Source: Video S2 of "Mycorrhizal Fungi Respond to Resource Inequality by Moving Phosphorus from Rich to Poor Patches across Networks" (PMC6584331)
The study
The authors grow the fungus Rhizophagus irregularis on transformed carrot roots (Daucus carota) in divided Petri dishes, give its network phosphorus patches of equal or unequal size, and ask how the fungus stores, moves and trades phosphorus with the root.

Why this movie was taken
It belongs to a separate experiment on transport inside living hyphae, under control conditions with no quantum-dot-tagged phosphorus added. The hyphae (strain A5 in the methods) had crossed into a root-free compartment. It is bright-field imaging of one region of the network; the methods describe an inverted microscope with a 40x phase contrast objective. The colours are a look-up table applied to the grey-scale image for contrast; they are not fluorescence and mark no molecule. The caption refers to a triangle formed by the hyphae. Single panel; printed clock 0.3 to 33.9 s, about 0.15 s per frame judging from the clock and frame count. Scale bar 100 µm.

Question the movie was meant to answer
How, if at all, do the cellular contents move within the hyphae of a connected network over tens of seconds?

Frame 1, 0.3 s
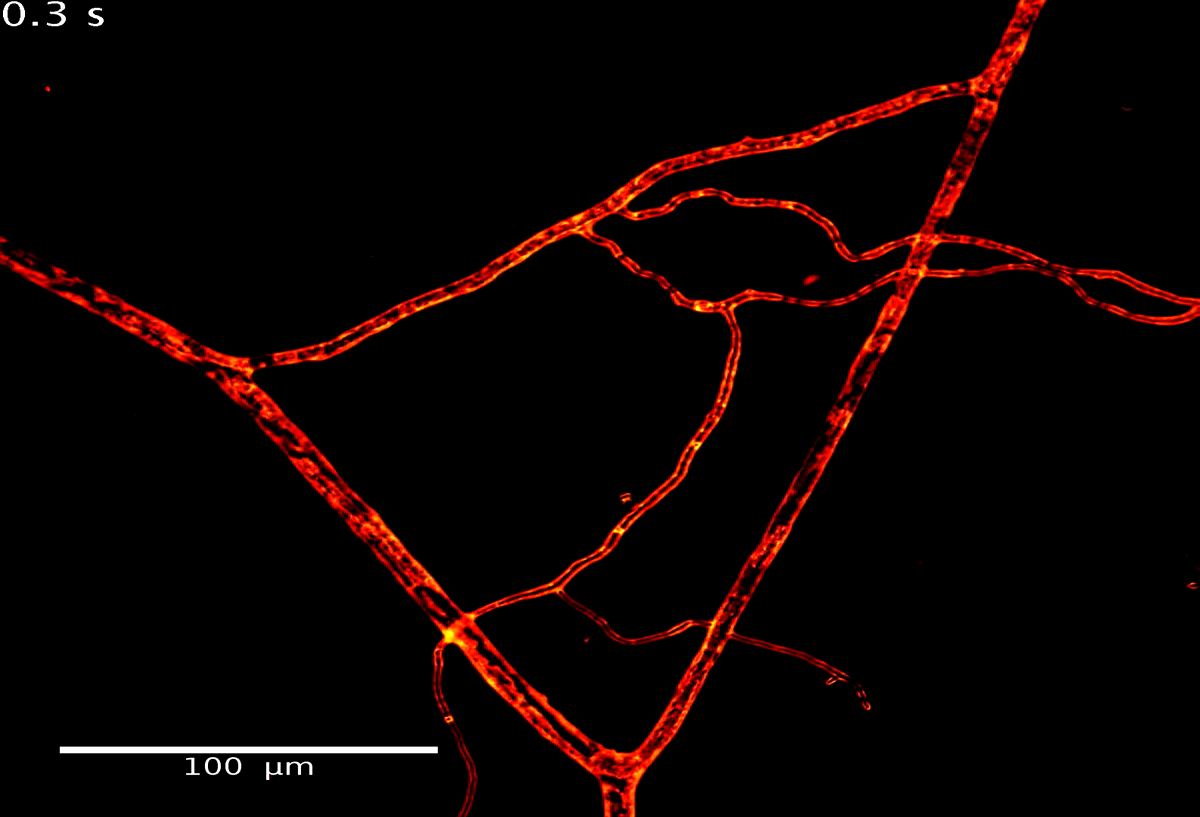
The extraradical mycelium of Rhizophagus irregularis is a living pipe network. Arbuscular mycorrhizal networks form one continuous cytoplasm (PMC11882455), so nuclei, mitochondria, lipid droplets and vacuoles share the same open tubes. From other work, phosphorus taken up from the substrate is stored as polyphosphate in vacuoles and carried toward the root, while root-derived carbon, largely as lipid, travels outward. Both must pass along these tubes, by motor-driven transport, bulk flow or both. The movie asks whether and how the contents move, and whether connected hyphae behave alike.

Here, two wide hyphae, the left about 8 µm across and the right about 6-7 µm, meet at a corner in a common trunk of about 10 µm, and a narrower hypha of about 5 µm bridges them to close the triangle. Branches only about 3 µm wide leave these; some cross a wide hypha and continue, so whether they fuse with it or merely pass over or under it is unclear. The wide hyphae are packed with granular contents broken by smoother stretches, probably vacuoles or organelle-poor cytoplasm, which suggests they are filled and alive. Many fine branches show mainly paired wall outlines with scattered inclusions, so they probably carry less material. Contrast is optical, so the granules cannot be identified, and one frame cannot reveal movement or its direction.

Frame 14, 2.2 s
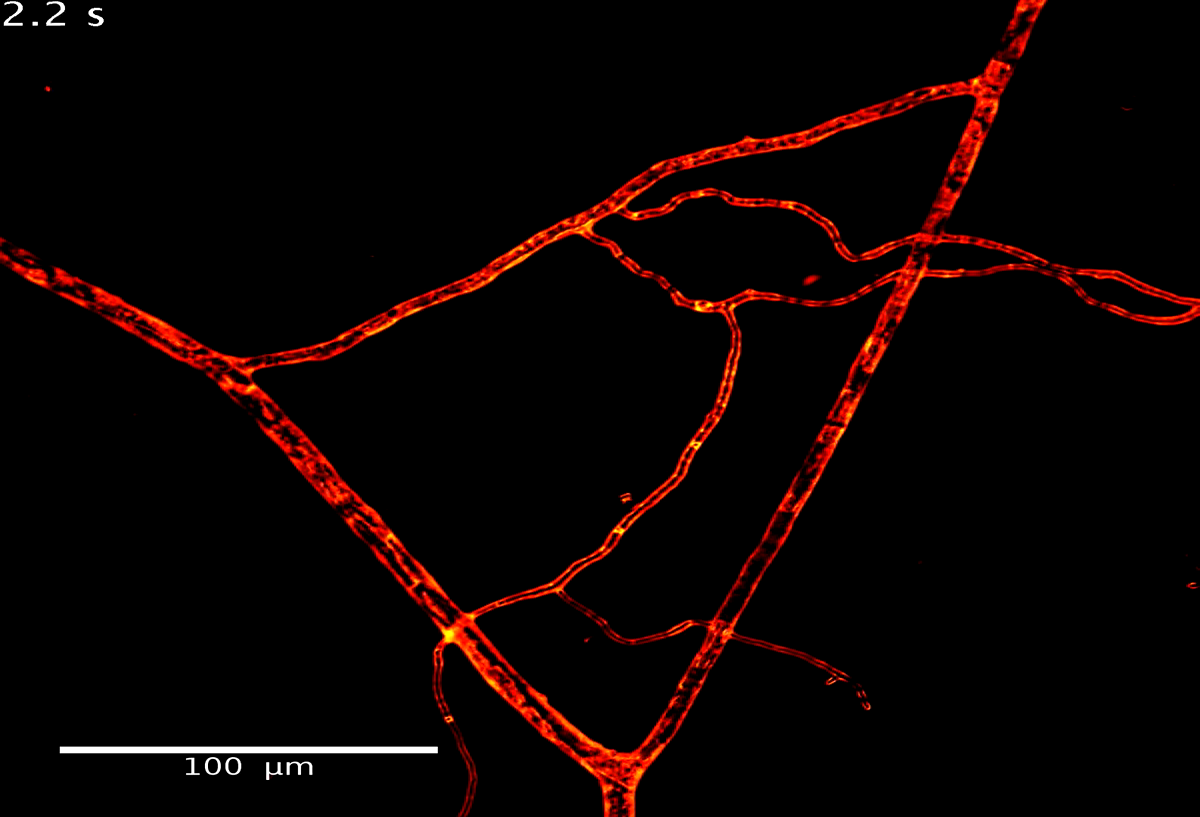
The whole triangle is already flowing as a connected circuit. The right-hand hypha carries its contents toward the lower corner in a rapid, coherent stream: one granular clump covers roughly 25 µm in 1.9 s, about 13 µm/s, and the smoother stretch behind it keeps pace. The walls and junctions stay put, which rules out drift of the sample.

The bridge draws part of the supply away from the right-hand junction, running toward the left hypha at about 7-8 µm/s. The left hypha carries its granules the other way from the right one, away from the trunk at about 6 µm/s, and the hypha beyond its upper junction continues outward at about 8 µm/s. The contents of the trunk creep up toward the corner rather than down. So the right-hand stream probably does not leave through the trunk but turns the corner into the left hypha.

Known microtubule motors in fungi usually carry cargo at a few µm/s, so the right-hand speed and the shared motion of granules and gaps probably mean bulk cytoplasmic flow, driven by a pressure difference along the network. Motors could account for the slower streams, and fast motor-driven streaming is not excluded.

The fine branches keep their most distinct inclusions in place, perhaps because narrow tubes resist flow or the inclusions are anchored.

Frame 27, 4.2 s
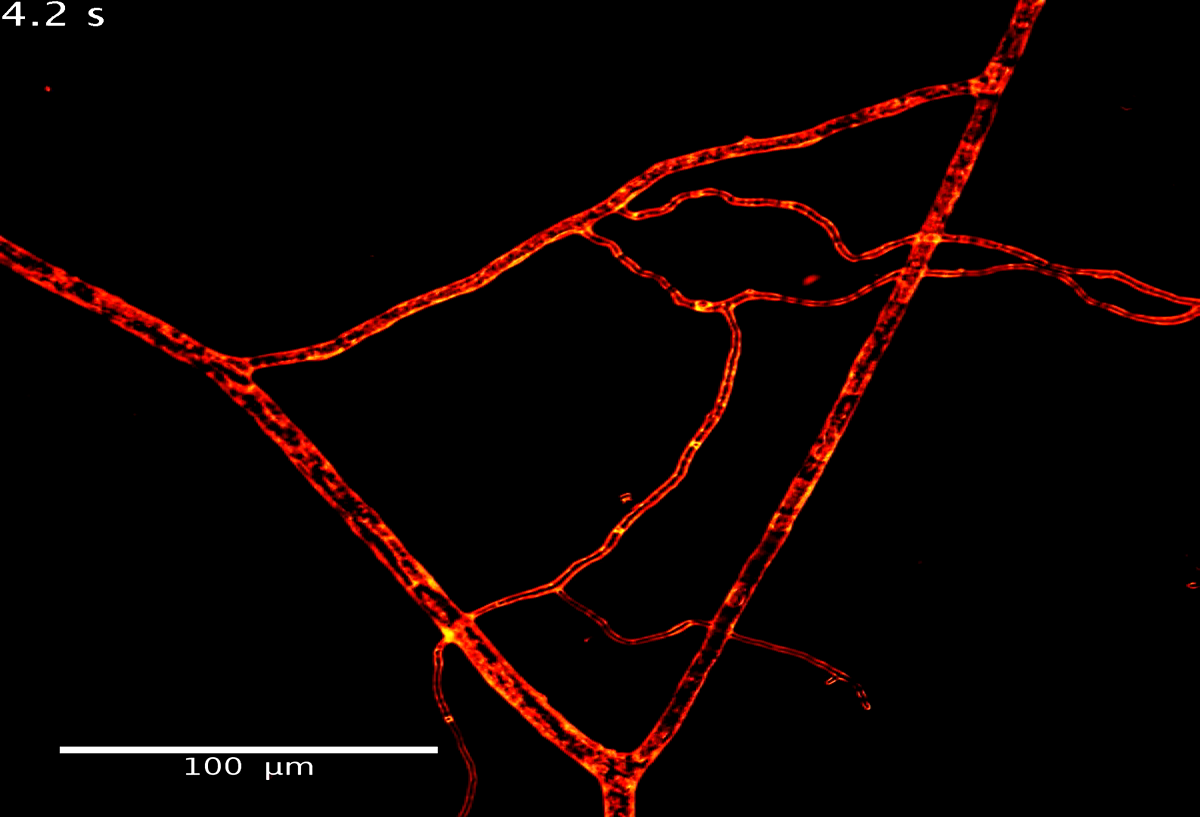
The stream in the right-hand hypha holds its speed and direction. The front of one granular block slides about 30 µm toward the lower corner in 2.0 s, about 15 µm/s, with a smooth, granule-poor stretch ahead of it and a small clump beyond moving at a similar rate. Because the spacing survives, the cytoplasm is probably being carried as a continuous column, as pressure-driven flow would do; coordinated motor-driven streaming remains possible. Not everything rides with it: inside the smooth stretch a small body near the wall stays in place, so some structures are tethered outside the moving core.

A smooth gap also passes from above the bridge junction into the hypha below it, so at least part of the stream arrives from farther up the network. The flow divides there, because the bridge keeps carrying material toward the left hypha at about 8 µm/s.

The left hypha goes on carrying most of its granules away from the trunk at about 6 µm/s, past one distinct body just above a fine-branch junction that stays nearly still from about 2.5 s and is probably anchored. The trunk contents still creep up into the corner, so both the trunk and the right-hand hypha probably feed the left one. The fine branches retain their prominent inclusions.

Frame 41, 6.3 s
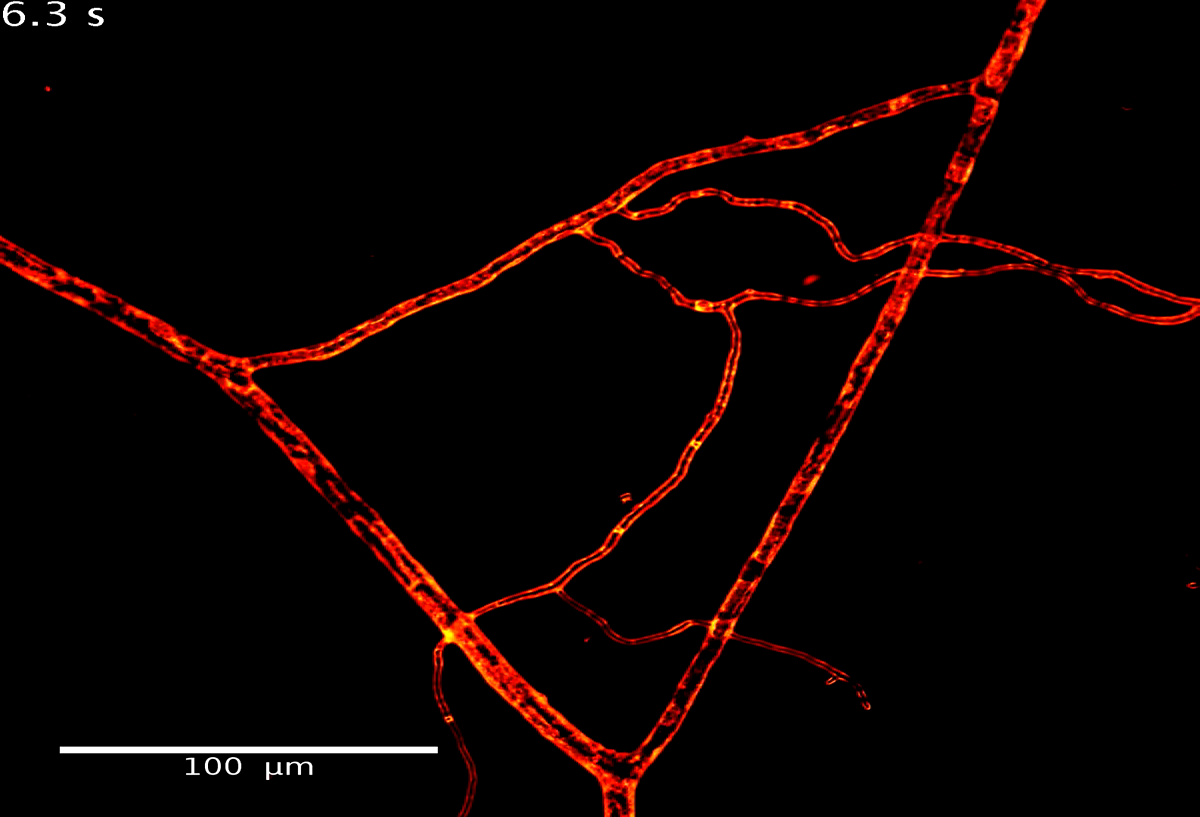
The right-hand hypha keeps pumping cytoplasm toward the lower corner. The granular block followed earlier advances another 30 µm or so, to where a fine branch crosses the hypha. Upstream, a second granule-poor stretch with a fairly sharp edge travels down from just below the bridge junction at roughly 12-13 µm/s, and by the end another smooth, rounded stretch occupies the junction itself. Such stretches probably are large vacuoles or organelle-poor plugs carried in the flow, so material reaches the corner in pulses rather than as a uniform mixture. The trunk contents meanwhile still move up toward the corner, so these pulses are probably bound mainly for the left hypha.

Two transport modes coexist in this tube: inside a smooth stretch, a small granule moves against the stream, away from the trunk at about 2.5 µm/s, while a granular plug sweeps past it. That speed suits motor transport along the cell's edge. In this species, simultaneous antiparallel streams within single hyphae are common (PMC11882455).

The bridge speeds up, from about 8 to about 13 µm/s, still toward the left hypha. The left hypha carries most of its granules away from the trunk at about 6 µm/s, with a faster stream of about 10 µm/s or more along its inner side.

The moving block passes both upper fine-branch crossings while distinct inclusions in the fine branches stay put. This fits branches that merely cross the hypha, or fused ones too narrow to draw much flow.

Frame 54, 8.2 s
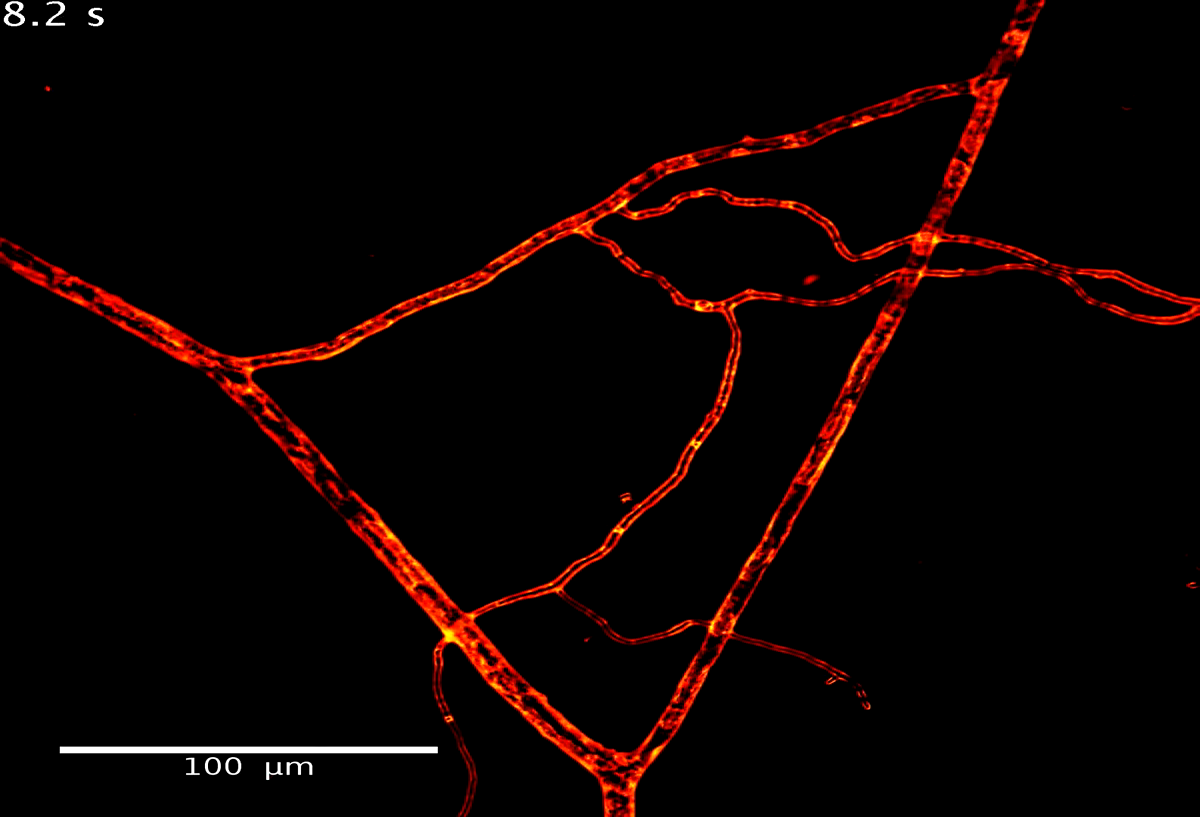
The flow is being shared out differently at the bridge junction: the right-hand hypha slows while the bridge speeds up. Below the junction the column moves at roughly 10-11 µm/s, against 14-15 µm/s earlier; a granular clump and two smooth gaps all advance about 20 µm in 1.9 s. Over the same time the bridge reaches about 14-18 µm/s toward the left hypha, and the hypha above the junction keeps delivering at about 16 µm/s. The supply has therefore not failed; the bridge, probably seeing a lower pressure at its far end, takes a larger share.

A small granular plug from the right-hand hypha reaches the lower corner and appears to turn into the left hypha along its inner side. Contents in the trunk still move upward at about 3 µm/s. This is more direct evidence that right-hand cytoplasm rounds the corner rather than draining down the trunk.

The left hypha keeps sending most of its granules away from the trunk at about 6 µm/s, but faster streams of 10-15 µm/s now advance through them, so different layers or files of the same hypha move at different speeds. The fine branches hold their inclusions.

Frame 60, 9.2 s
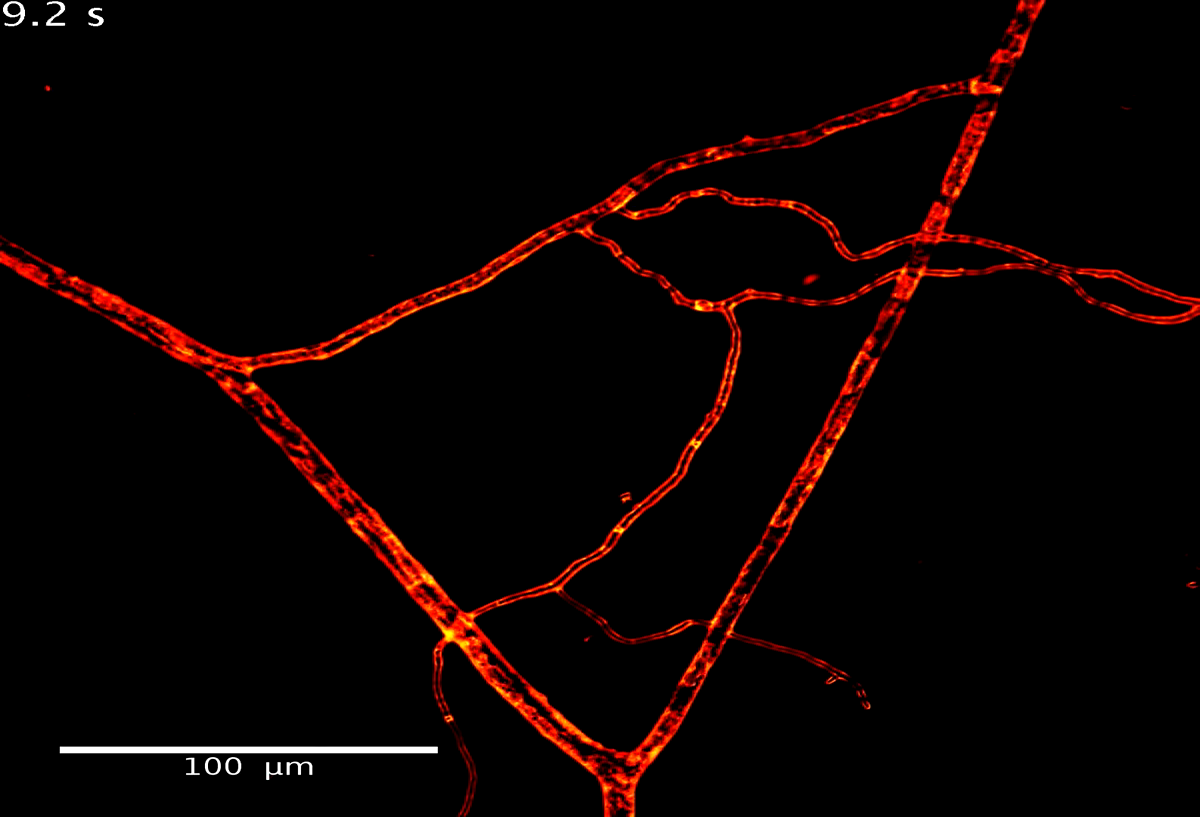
The whole circuit surges. The right-hand hypha speeds up again, covering about 15 µm in 1.0 s and reaching roughly 16-20 µm/s by the end, and its smooth gaps and granular blocks move together toward the lower corner. The bridge accelerates even more, from about 18 to about 25 µm/s, carrying bright granules toward the left hypha faster than the main stream itself, so the flow divides at the right-hand junction. Granular material now lies across the bridge's mouth.

The left hypha and the hypha beyond its upper junction join the surge: fast streams run away from the trunk and outward at roughly 15-20 µm/s, among granules that still move at about 6 µm/s. The trunk also sends its contents up into the corner a little faster, at about 4-5 µm/s. Acceleration of all these connected tubes together, downstream of both junctions, is what stronger suction from beyond the upper left junction would produce, or stronger pushing from the upper right and the trunk; nothing in the view shows which. These speeds exceed usual fungal motor rates, so bulk flow is the likelier carrier.

The fine branches again retain their distinct inclusions, so they show no comparable flow.

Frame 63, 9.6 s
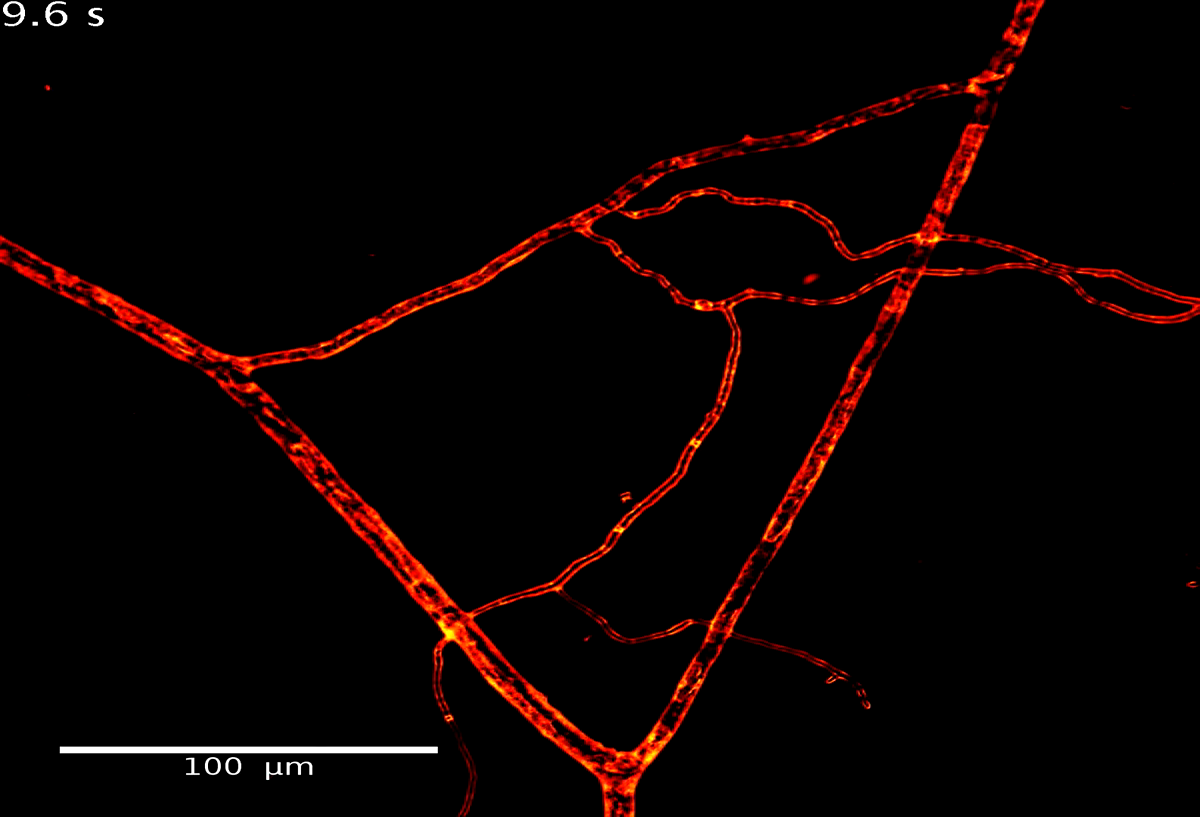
The surge ends almost at once: within about 0.3 s the right-hand hypha's cytoplasm drops from nearly 20 µm/s to about 1 µm/s. The upper, middle and lower reaches brake together, so the whole column stops as a unit. The bridge brakes with it, from about 26 to about 9 µm/s, but keeps running toward the left hypha. Such sudden braking across connected tubes suggests that a path out of this region was blocked or the driving pressure collapsed; synchronised switching of many motors would have to be very fast. The walls of the fine branches dim by about a fifth at the same moment, so a small jolt or focus change could have accompanied the stop and a disturbance of the dish cannot be excluded.

The left hypha does not stop: a fast stream, with a smooth elongated stretch behind its granular head, still runs away from the trunk at more than 10 µm/s, so it is partly independent of the right-hand column. The trunk contents also keep moving up.

A smooth, granule-poor stretch sits just below the bridge junction behind the sharp rear edge of the last granular block. The fine branches hold their inclusions.

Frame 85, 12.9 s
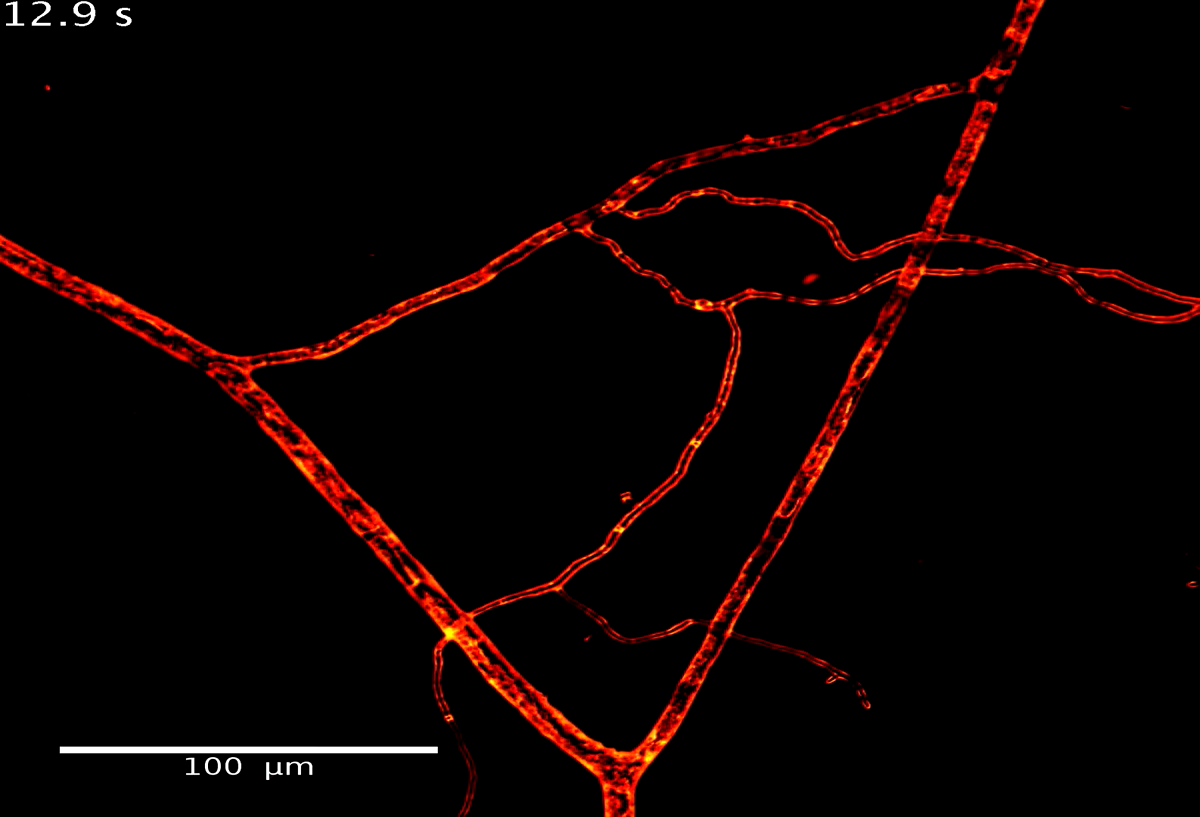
The right-hand hypha now creeps away from the trunk, then starts to run that way in earnest. Two block edges about 120 µm apart retreat in step at 1-2 µm/s for most of the interval, after which the column quickens sharply in the last half second. The total is about 7 µm, and the upper smooth gap backs into the junction. During the creep the bridge still draws material toward the left hypha at about 4 µm/s, while contents above the junction hardly move, so the retreating column may simply be feeding the bridge. The late acceleration of such distant features together fits a changed pressure difference along the tube; its cause is not visible.

The bridge slows to about 1-2 µm/s by the end. Fine streaks in it pass some larger bodies that have nearly halted, so it too carries material at more than one speed.

The left hypha still carries its contents away from the trunk at about 5-6 µm/s. A smooth, elongated body moves up from beside the fine-branch junction at very roughly 8 µm/s, slowing as it goes, and the trunk keeps supplying the corner from below at about 5 µm/s. Connected hyphae thus move in opposite senses along the triangle at the same time. The fine branches keep their inclusions.

